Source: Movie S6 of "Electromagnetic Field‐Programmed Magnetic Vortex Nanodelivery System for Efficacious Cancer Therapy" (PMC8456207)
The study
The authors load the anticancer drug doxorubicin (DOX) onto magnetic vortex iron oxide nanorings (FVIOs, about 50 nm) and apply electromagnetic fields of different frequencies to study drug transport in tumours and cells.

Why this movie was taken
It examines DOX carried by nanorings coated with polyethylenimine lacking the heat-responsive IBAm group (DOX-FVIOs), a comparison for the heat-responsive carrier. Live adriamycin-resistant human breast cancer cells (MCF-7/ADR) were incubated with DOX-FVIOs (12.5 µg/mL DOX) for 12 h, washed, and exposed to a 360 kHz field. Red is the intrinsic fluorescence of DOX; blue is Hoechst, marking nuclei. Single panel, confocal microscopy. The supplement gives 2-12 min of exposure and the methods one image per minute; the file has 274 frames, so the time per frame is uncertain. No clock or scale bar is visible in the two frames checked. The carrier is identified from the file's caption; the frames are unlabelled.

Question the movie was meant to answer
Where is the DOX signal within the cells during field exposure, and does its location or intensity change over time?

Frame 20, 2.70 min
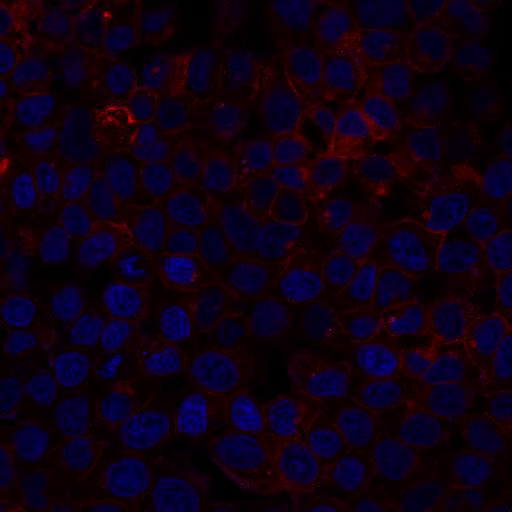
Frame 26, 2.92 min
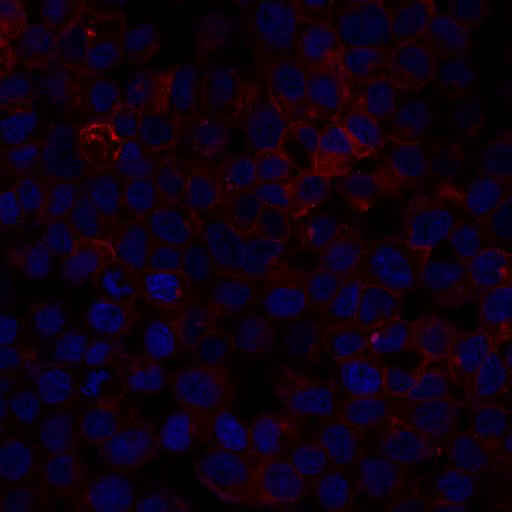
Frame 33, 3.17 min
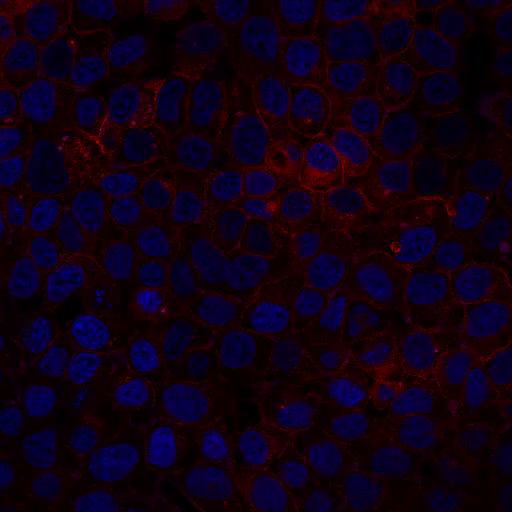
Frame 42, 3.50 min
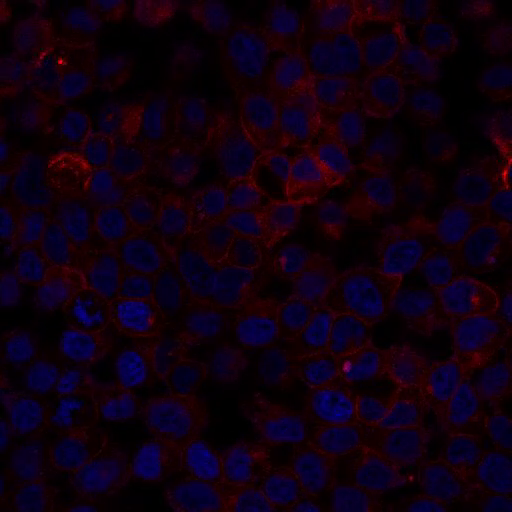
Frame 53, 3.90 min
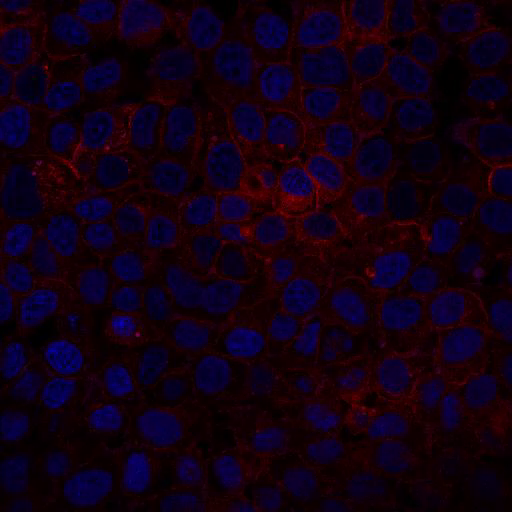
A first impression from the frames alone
Diffuse cytoplasmic doxorubicin roughly doubles while margins and puncta persist. Seen: the cytoplasm is nearly black between thin drug-lined margins in early slices and evenly filled by 11.96 min. In matched slices the dim cytoplasm gains most, and the notes measure about a twofold perinuclear rise. Margins and juxtanuclear puncta keep their contrast above it. Nuclear Hoechst is nearly level until about 6 min, so brightness drift shared by both channels explains little of the early rise. Inference: the carrier lacking IBAm may still leak or dequench drug slowly, residual uptake may continue, or the drug channel alone may drift. This goes against reading the comparison carrier as simply inert.

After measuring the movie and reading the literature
Drug haze fills cytoplasm; cause not settled
In one movie of cells carrying a drug carrier meant not to respond to heat, a diffuse red drug glow builds up in the cytoplasm while the brighter cell edges keep their height above it, but the nuclear stain brightens too and no control exists, so a leak of drug is not shown.

Does doxorubicin spread into the cytoplasm from a carrier that should hold it? First the limits: this is one field in one movie, and the tests that would decide, unloaded or no-field cells, fixed-gain stacks and lifetime imaging, are not available.

What is seen is sound. After registering the drifting tissue and pairing similar slices, flat cytoplasm gains about 1.6x from frame 60 to 273, and 48 of 48 tiles rise between frames 10 and 274. The extra red is confined to cells and weighted to cytoplasm: 10 grey levels there, 4.5 in nuclei and under 2 in gaps. The height of margins above cytoplasm stays within 0.96-1.11 of its start, lagging Hoechst in 38-40 of 41 tiles. Diffuse signal is added beneath nearly unchanged fine structure, so an offset or a pure gain cannot be the whole story.

Its cause is open. Hoechst, which has nothing to do with the carrier, rises as much from frames 40-60 to 255-273, and red leads in only 20-27 of 41 tiles. That points to a recording change, but the time courses disagree: red leads early, in 30/35 to 36/36 tiles, and Hoechst leads later, with red ahead in only 5-15 of 48. A single shared gain is therefore not shown. The early red excess is 1.20-1.34 in poorly matched slices and 1.07-1.18 in better matched ones over a shorter interval, against 1.02-1.06 in nearby null pairs. A real excess is possible but small.

Recording changes do occur. At the last frame the same tissue jumps 1.20x in cytoplasmic red while Hoechst moves 1.06x; by eye that frame is the panel labelled 10 min in the paper, with the preceding field labelled 12 min. In the comparison movie, red and Hoechst move together in 5 of 5 segments, up in three and down in two as judged by red, and step at joins. Scanning light is unlikely, as tissue mostly out of view rose as much as tissue always scanned.

The paper reports perinuclear retention and plots only nuclear percentage. Its supplement shows about 8% release from this carrier in a tube and diffuse cytoplasmic drug overlapping carrier. Passive leak from magnetic carriers is known.

Inference: recording or optical change about 45%, drug release or dequenching about 30%, changed efflux or staining about 12%, other causes the rest. The comparison carrier is neither shown to leak in cells nor shown to be inert by this movie.

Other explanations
1. SLOW RELEASE, DEQUENCHING OR DISPERSAL OF DOX INTO CYTOPLASM (about 30%). For: cell-confined, cytoplasm-weighted addition with unchanged fine structure (38-40 of 41 tiles); early red excess in 30/35 to 36/36 tiles. Against: red lags Hoechst after about frame 135; the paper's tube assay reaches only about 8% release, nearly flat after 4 min (Fig S10C); Fig S9C shows drug overlapping carrier. Mechanism untested.

2. FALLING EFFLUX OR CONTINUED STAINING (about 12%). DOX and Hoechst are both pump substrates in resistant cells (established knowledge), so both could rise at different rates. Against: cells were washed; no pump or medium control.

3. RESIDUAL NANORING UPTAKE OR MARGIN-TO-CYTOPLASM TRANSFER (about 8%). Against: margins do not fall (x1.31).

4. SCANNING-LIGHT DAMAGE (about 3%). Disfavoured: in the last frame, tissue in field for under 60 frames rose x2.54 since frame 10, tissue in field throughout x2.21.

5. LATERAL SHADING ALONE (about 2%). Frames 10 and 274 lie within about 50 px of the same field yet differ x2.4 in cytoplasm.

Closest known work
NEAREST: PMC8456207 (source, opened): same cells, carrier and field; perinuclear retention, about 8% tube release. Left as new: only the unreported rise of diffuse cytoplasmic red in its Movie 6, cause open.
PMC6215271 (opened): two magnetic polymer carriers lose 10% and 24% of DOX passively in 4 h at 37 C. Same: passive leak. Differs: tube assay, hours, no live intensity course.
PMC7324358 (opened): DOX on iron oxide in HeLa is mainly cytoplasmic, weak in nuclei, with a gradient read as possible release. Differs: no field, 24 h end point.
PMC7466571 (opened): lifetime imaging separates nuclear from membrane-associated cytoplasmic DOX on graphene oxide; the test missing here.
PMC6071107 (opened): magnetic lysosomal heating plus free DOX; no DOX time course in the passages read.
PMC5830607 (abstract only): DOX fluorescence recovers on release from gold.

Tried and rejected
Shared linear gain as sole cause: came out against, which lowers my earlier weight on it. Uniform offset: rejected. Display curve alone: disfavoured, with one null pair at +2 and regression to the mean a weakness. Scanning light: disfavoured. Shading alone: rejected. Saturation: none. Mitotic figures as a clock: inconclusive. Figure panels matched to frames by eye only. Photon-noise gain test not attempted, because the file is compressed video.

